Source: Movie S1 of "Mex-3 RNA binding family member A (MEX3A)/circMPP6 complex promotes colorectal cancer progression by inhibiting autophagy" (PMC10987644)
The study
The authors examine the RNA-binding protein MEX3A in human colorectal cancer cells, including how it is distributed in the cytoplasm and whether its predicted intrinsically disordered regions (IDRs) matter for this. They compare full-length MEX3A with two truncated versions.

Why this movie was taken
It is a fluorescence recovery after photobleaching (FRAP) test in a living DLD-1 cell (human colorectal cancer line) transfected with full-length MEX3A fused to EGFP (EGFP-MEX3A-FL). Green is the tagged protein. The single panel is a close view of one cytoplasmic EGFP-MEX3A punctum, not a whole cell. Laser-scanning confocal (Zeiss LSM880, fast Airyscan); bleaching with the 488 nm laser at 90% power for 30 s, then tracking for 6 min at 0.5 s intervals. No clock or scale bar is visible in the two frames checked; the related figure uses a 500 nm bar. It is not stated whether the file includes frames before the bleach, and many frames are repeats. Identification rests on caption and file order.

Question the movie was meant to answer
How does the green signal of the punctum behave over time around and after photobleaching, and does its shape or position change?

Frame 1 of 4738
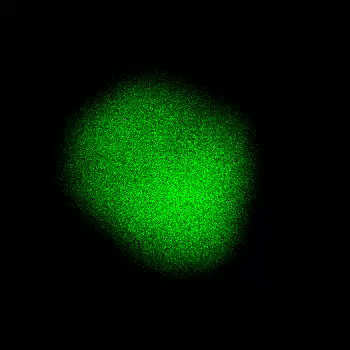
The cytoplasmic punctum is packed with EGFP-MEX3A and shows no obvious bleached hole, so it is probably in its pre-bleach state, although it could instead be a recovered one because the file's starting point is not stated. MEX3A is known to bind RNA through two KH domains and carries a C-terminal RING finger typical of E3 ubiquitin ligases; in other work it has been found in cytoplasmic RNA granules such as P-bodies. Its predicted disordered regions could make many weak contacts with one another and with RNA-bound partners, concentrating the protein without a membrane. Such an assembly can be liquid-like, with molecules constantly swapping with the cytosol, or gel-like, holding them in place.

Bleaching tests which applies: it destroys EGFP fluorescence but should leave MEX3A in place, so signal returns only if unbleached molecules move in.

Here the protein fills one continuous, roughly rounded body, denser toward one side and tapering at its margin, while the surrounding cytosol is nearly dark at this display setting. The bulging outline could mean two touching condensates or incomplete rounding, but at this near-diffraction scale blur could hide substructure. Roundness alone does not show fluidity; exchange has to be measured.

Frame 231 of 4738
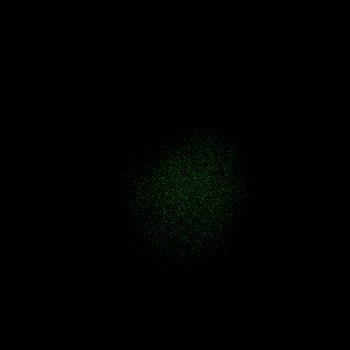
Fluorescent EGFP-MEX3A is beginning to reappear in the punctum after the bleach, which settles that the opening state was pre-bleach. The signal first fell almost to darkness across the whole body, then rose to the faint but clear level seen now, still far below the start. Because no bright part of the punctum was left in view to redistribute from, the new signal probably comes from unbleached MEX3A entering from the cytosol, or from portions above or below the focal plane. That would mean at least some molecules are exchanging, as weak IDR and RNA contacts would allow. EGFP returning from a reversible dark state could also add to an early rise, so sustained recovery is the stronger test.

The returning protein is spread through the interior with no bright rim, though blur could hide entry from the edge. It fills a smaller area, with one flank of the original body still dark; dim margins falling below the display level could explain this without real shrinkage.

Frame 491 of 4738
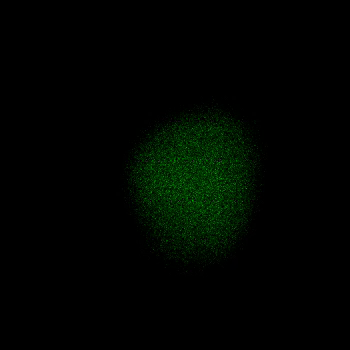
EGFP-MEX3A keeps accumulating in the punctum: its signal climbs steadily from barely visible to moderately bright across the body. If the repeated frames are evenly spaced, this took roughly 20 s. A sustained rise makes brief EGFP dark-state reversal a weaker sole explanation and favours unbleached MEX3A moving in, although refocusing could contribute.

A protein of this size diffusing freely would cross a submicron body in about a second or less. The slower return therefore suggests that something else limits it, probably release of bleached molecules from RNA and IDR contacts, or resupply from cytosol depleted by the long bleach.

The interior brightens together, with no front advancing from the rim, as expected if molecules mix inside faster than they enter, though blur could hide a gradient. The visible body widens as dim margins emerge, supporting the earlier display-threshold reading over real shrinkage. It stays in place as one rounded body, with small outline changes but no clear fusion or splitting.

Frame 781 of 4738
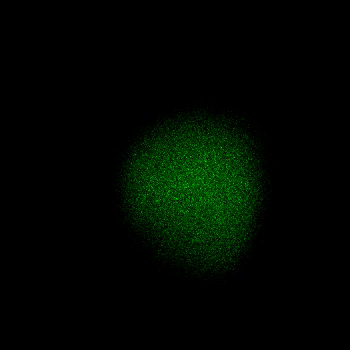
EGFP-MEX3A keeps returning to the punctum, but the gain is smaller than over the preceding, similar stretch of roughly 20 s: the interior goes from moderately bright to somewhat brighter and denser, strongest toward the middle. Slowing is what exchange predicts, because as fluorescent molecules replace bleached ones, the imbalance driving net recovery shrinks. A dwindling supply of unbleached protein nearby could do the same, and so could a fraction of MEX3A held firmly on RNA or partner proteins. Only the final plateau, corrected for imaging bleach, would help separate these.

The bright centre need not be a core, since a rounded body is thickest there. The punctum's outline lengthens, then becomes broader and lopsided, with slight shifts but no lasting travel. A soft condensate deforming, or an uneven one tumbling in the crowded cytoplasm, could produce this; motion during scanning or focus drift could too, so it does not by itself show fluidity.

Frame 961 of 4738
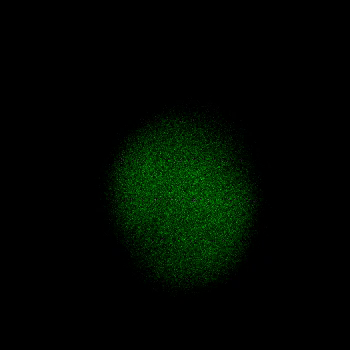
Net return of EGFP-MEX3A to the punctum has nearly stalled: over roughly 14 s, if the repeated frames are evenly spaced, the interior gets no clearly brighter, and the formerly bright middle becomes slightly dimmer and more even with its surroundings. Exchange may well continue, since a flat signal means only that gains and losses match. Unbleached MEX3A could be entering about as fast as fluorescent molecules leave, or as fast as repeated imaging bleaches them. A small focus change could also mask a slow rise, so this is not yet proof of a final plateau or of a tightly bound fraction.

The condensate gradually shifts a little, losing signal along one flank while the opposite side and one end extend, and its lopsided outline becomes a fuller oval. This paired loss and gain suggests the body is drifting, turning or deforming in the cytoplasm rather than growing by recruiting protein. It remains a single body, with no fusion or splitting to test its fluidity.

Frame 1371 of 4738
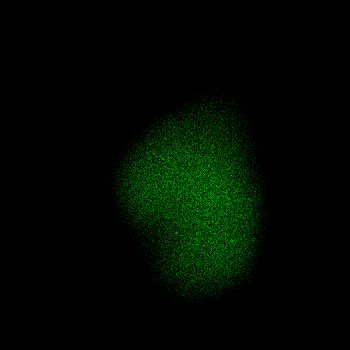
Net return of EGFP-MEX3A resumes, more slowly than at first, while the condensate changes shape. Over roughly 30 s, if repeated frames are evenly spaced, the interior brightens from about 38% to 43% of its pre-bleach level and the whole body's signal rises by about a fifth. Unbleached MEX3A is therefore probably still entering faster than it is lost, and the earlier stall was not the final plateau, although more of the body coming into focus could contribute.

The full oval gradually lengthens and becomes two-lobed as indentations appear on opposite flanks. One indentation then largely fills in, leaving a bent body with a notch on the other side. MEX3A signal stays continuous and bright across the waist, so there is no visible split.

This revives the possibility of two closely touching condensates, but a single soft body pushed by its surroundings, or an irregular one turning to show another profile, would look similar. In other systems, submicron droplets of low viscosity round up within about a second. The persistent lobed outline therefore hints at slow relaxation, attachment to RNA or other structures, or continuing force from the cytoplasm; focus drift could also alter the outline.

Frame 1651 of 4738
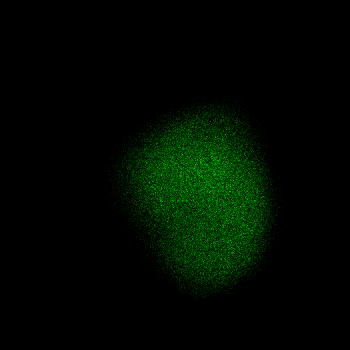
The MEX3A condensate partly rounds up while its slow recovery continues: over roughly 20 s, if repeated frames are evenly spaced, whole-body and interior signal each rise by roughly 5 to 8%. The remaining notch fills within about the first 10 s, at first with dim signal. The bent body then becomes a fuller oval, slightly shorter along its long axis and broader across, though the formerly notched flank stays somewhat flattened.

Surface tension could produce this, since weakly bound MEX3A and RNA can rearrange and minimise the exposed surface. If so, seconds-long relaxation in such a small body implies a viscous, perhaps partly elastic material, and makes a rigid, fixed shape less likely. Two touching condensates merging would also fill a notch, but the signal was already continuous across the waist and the body had been oval before, so reversible deformation is at least as likely. An irregular body turning, or focus drift, could still mimic rounding.

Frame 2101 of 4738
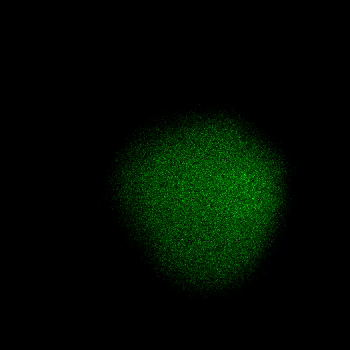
The MEX3A condensate gains signal only slowly now and ends rounder, but it does not round up steadily. Over roughly 34 s, if repeated frames are evenly spaced, whole-body signal rises by about 7% while the brightest interior barely changes, so much of the gain comes from the body filling more of the focal plane. It first becomes more angular, with one end narrowing and the flank beside it flattening. Mainly in the second half, the flattened flanks fill out, the narrow end draws back and the opposite side bulges, leaving a shorter, broader body.

Surface tension acting alone on a droplet should round it without such a reversal. The cytoplasm, or tethers to RNA or other structures, may therefore be deforming a soft body that relaxes when the force eases. An irregular body turning, or focus drift, remains possible, so my earlier surface-tension reading is weaker.

EGFP-MEX3A is now somewhat brighter toward the bulging flank. Greater thickness there or tilting could explain this better than local recruitment, since no bright front enters from the edge.

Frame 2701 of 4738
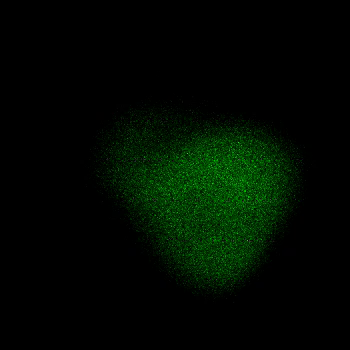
The MEX3A condensate develops a dimmer side lobe while net recovery pauses: over roughly 45 s, if repeated frames are evenly spaced, whole-body signal stays level and the brightest interior dims by about 6%. The lobe first shows as faint signal beside one flank about 15 to 25 s in, becomes less distinct, then returns and extends further, leaving a shallow indentation between it and the main body. The flank below it flattens.

Continuous signal joins the two, so this is neither a split nor a fusion. A soft condensate could be pulled out by a tether or squeezed by its surroundings, giving a thinner and therefore dimmer extension. A smaller neighbouring condensate, touching it but mostly above or below focus, would look similar and strengthens the two-body possibility. The lobe's fading and return favour tilting or focus changes over steady growth by recruitment, and the same tilting could dim the main body and hide a slow gain. The lobe's dimness alone cannot show slower MEX3A exchange there.

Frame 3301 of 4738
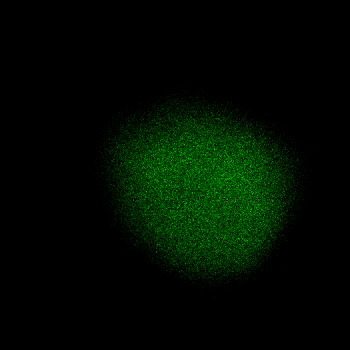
The MEX3A condensate takes its dim side lobe into one rounded, evenly bright body, and its signal rises again. Over roughly 45 s, if repeated frames are evenly spaced, whole-body signal rises by about 17%, nearly all in the last 15 s, and the interior brightens slightly. The lobe is faintest about 15 to 20 s in, as the main body becomes angular. It then brightens toward the level of the main body, the indentation fills, and in the last 10 s or so the opposite corner draws in and the narrow end broadens.

MEX3A merely spreading into the lobe from the main body would leave the total unchanged and should dim the body, and the main body did not dim. The added signal must have come from outside the imaged section. Its speed, after a long flat stretch, makes the lobe thickening or tilting into focus likelier than a sudden burst of recruitment from the cytosol.

A soft body relaxing after deformation would round up like this, since surface tension pulls extensions and corners in together. A smaller touching condensate merging, or moving into focus, would look similar, but no distinct second body was ever resolved. The repeated return to a rounded outline is compatible with slow, viscous behaviour, but turning could still mimic it.

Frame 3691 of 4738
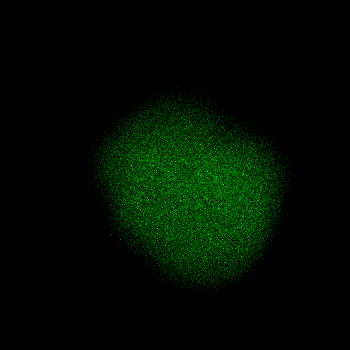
The MEX3A condensate loses its rounded outline and only partly regains it. Over roughly 30 s, if repeated frames are evenly spaced, its interior brightness holds steady while its whole-body signal creeps up by about 5%, as the bright area widens. In the first 10 s or so, one end sharpens and a neighbouring flank draws in. A shallow indentation then forms on the opposite flank, leaving a three-cornered body for about 10 s, before the drawn-in flank fills out and the corners soften. The indentation remains, though shallower.

The return of an indentation weakens the idea that a second condensate had fully merged with the main body, since completed liquid fusion should not readily reverse. Surface tension would also oppose the corners, so a soft body repeatedly pushed by the cytoplasm or pulled by tethers is a better guess. An irregular, stiffer body turning through the focal plane could give the same profiles. Steady interior brightness during reshaping argues against major recruitment or loss of MEX3A as the cause.

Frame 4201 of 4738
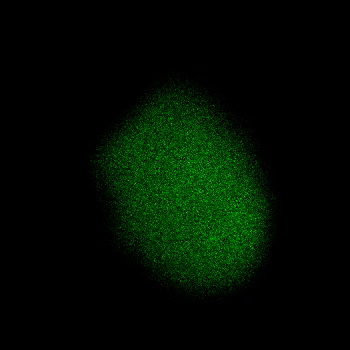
The MEX3A condensate loses its indentation but stretches into a longer, narrower oval instead of rounding up, while EGFP-MEX3A still accumulates slowly: over roughly 39 s, if repeated frames are evenly spaced, whole-body and interior signal each rise by about 5%. The indentation first deepens for several seconds as the end beside it narrows, then fills over the next 15 to 20 s. The flank that carried it later flattens and draws in, mostly in the last 10 s or so, as the body lengthens.

Surface tension could fill the indentation but would oppose this elongation, so a pull or squeeze from the cytoplasm on a soft body is a reasonable guess; an irregular body turning remains equally possible. Filling and loss of the indentation again occur without any resolved second body, so they do not show fusion.

EGFP-MEX3A ends slightly brighter near the drawn-in flank, toward the end away from the narrowed tip. Since the body as a whole gains only slightly, greater thickness or tilt there is likelier than recruitment to that spot.

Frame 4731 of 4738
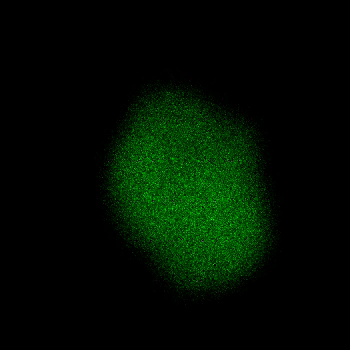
The MEX3A condensate ends the recording still gaining signal: over roughly 40 s, if repeated frames are evenly spaced, its interior and whole-body signal each rise by about 9%, with the interior reaching about half its pre-bleach level. It holds its long oval shape for about the first 20 s. Then the pointed corner on one flank softens and draws in while the opposite flank bulges outward near the narrow end, which broadens. A shallow indentation forms on the first flank, toward the other end.

This paired loss and gain fits a soft body pushed or tethered in the cytoplasm, or an irregular one turning; the final outline is not what surface tension alone would produce. The bright patch noted earlier evens out within several seconds, so it was probably not lasting recruitment.

The total has climbed in most intervals since the rise first stalled, roughly doubling, while the interior rose more modestly. Recovery is therefore unfinished: at least part of the MEX3A pool probably exchanges quickly, within the first minute, and more arrives over minutes, although a larger section coming into focus accounts for some of the later gain. With no final level, the held fraction cannot be read from this recording, and any role of the IDRs needs the truncated proteins.

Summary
MEX3A, an RNA-binding protein, is concentrated in a cytoplasmic condensate, probably by weak contacts among its disordered regions, RNA and partner proteins. Bleaching darkens the EGFP tag but should leave MEX3A in place, so lasting recovery points to unbleached molecules entering. Times assume the repeated frames evenly span the 6 min; percentages are display values relative to pre-bleach, uncorrected for imaging bleach.

The condensate is bright for about the first second, then wholly dark; the 30 s bleach itself is not shown. EGFP-MEX3A is faintly back by about 6 to 10 s. The interior reaches about 11% by 18 s, 30% by 37 s and 42% by 59 s, then stalls briefly (38% at 73 s). It rises slowly to about 45% by 125 s, stays near that level to about 280 s, and reaches about 52% at the end. Whole-body signal keeps climbing longer, from 27% at 59 s to 54% at the end, with a pause from about 160 to 235 s. This fits fast exchange of part of the MEX3A pool plus slower arrival, with some later gain from a larger section in focus.

Meanwhile the condensate becomes two-lobed (about 104 s), partly rounds up (about 125 s), shows a dim side lobe (about 205 s), takes it in as total signal rises (about 251 s), and ends as an indented oval. No split or fusion is resolved.

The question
The movie answers this largely. The punctum's signal drops to darkness, recovers steeply for about a minute, then rises slowly and unevenly to about half its starting level, without a clear final plateau. Frame 1 is pre-bleach, frames 231 to 781 the steep rise, and frames 961 to 4731 the slow phase. The shape changes repeatedly and partly reversibly (frames 1371, 1651, 2701, 3301 and 4731). The centre wanders by up to about a quarter of the body's width, without lasting travel. The mobile fraction, rate and fluidity remain uncertain, because recovery is incomplete and focus drift or turning could alter the signal and outline.

The paper's companion movies, one punctum each, help. At the end, interior signal is about 45% for full-length MEX3A in SW480 cells, about 82% and 59% for the IDRs alone in DLD-1 and SW480, and about 17% and 3% without the IDRs. Near-absence of early return without the IDRs makes EGFP dark-state reversal an unlikely main source here, and suggests the IDRs favour exchange; single puncta cannot prove it.

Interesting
1. EGFP-MEX3A returns over tens of seconds throughout the body, with no visible front. In theory, recovery of a fully bleached droplet can be limited by supply from the dilute phase, internal mixing or the interface (PMC11424094); here supply, the interface or release from RNA may limit it more than mixing. Confidence is moderate, because blur could hide a gradient. Half-bleaching, which separates internal mixing from exchange (PMC9758202), and KH-domain mutants would help.

2. The bright area is small at first, about 60% of its pre-bleach size at 59 s, and regains that size only by about 250 s. Dim margins hidden by the display explain the early part, but not later growth at similar interior brightness. Slower return in one part of an uneven body, or tilting into focus, could. Confidence is low; Z-stacks and unbleached control puncta would test it.

3. Full-length condensates deform strongly, while IDR-only droplets stay rounder in both cell lines despite recovering more. RNA contacts or tethers through the rest of the protein may stiffen or pull the body; stress granules in other cells are viscoelastic with irregular base shapes (PMC10191439). I am confident that the outline changes, but not of the cause. Fast volumetric imaging with labelled microtubules and RNA, and nocodazole, could distinguish deformation from turning.

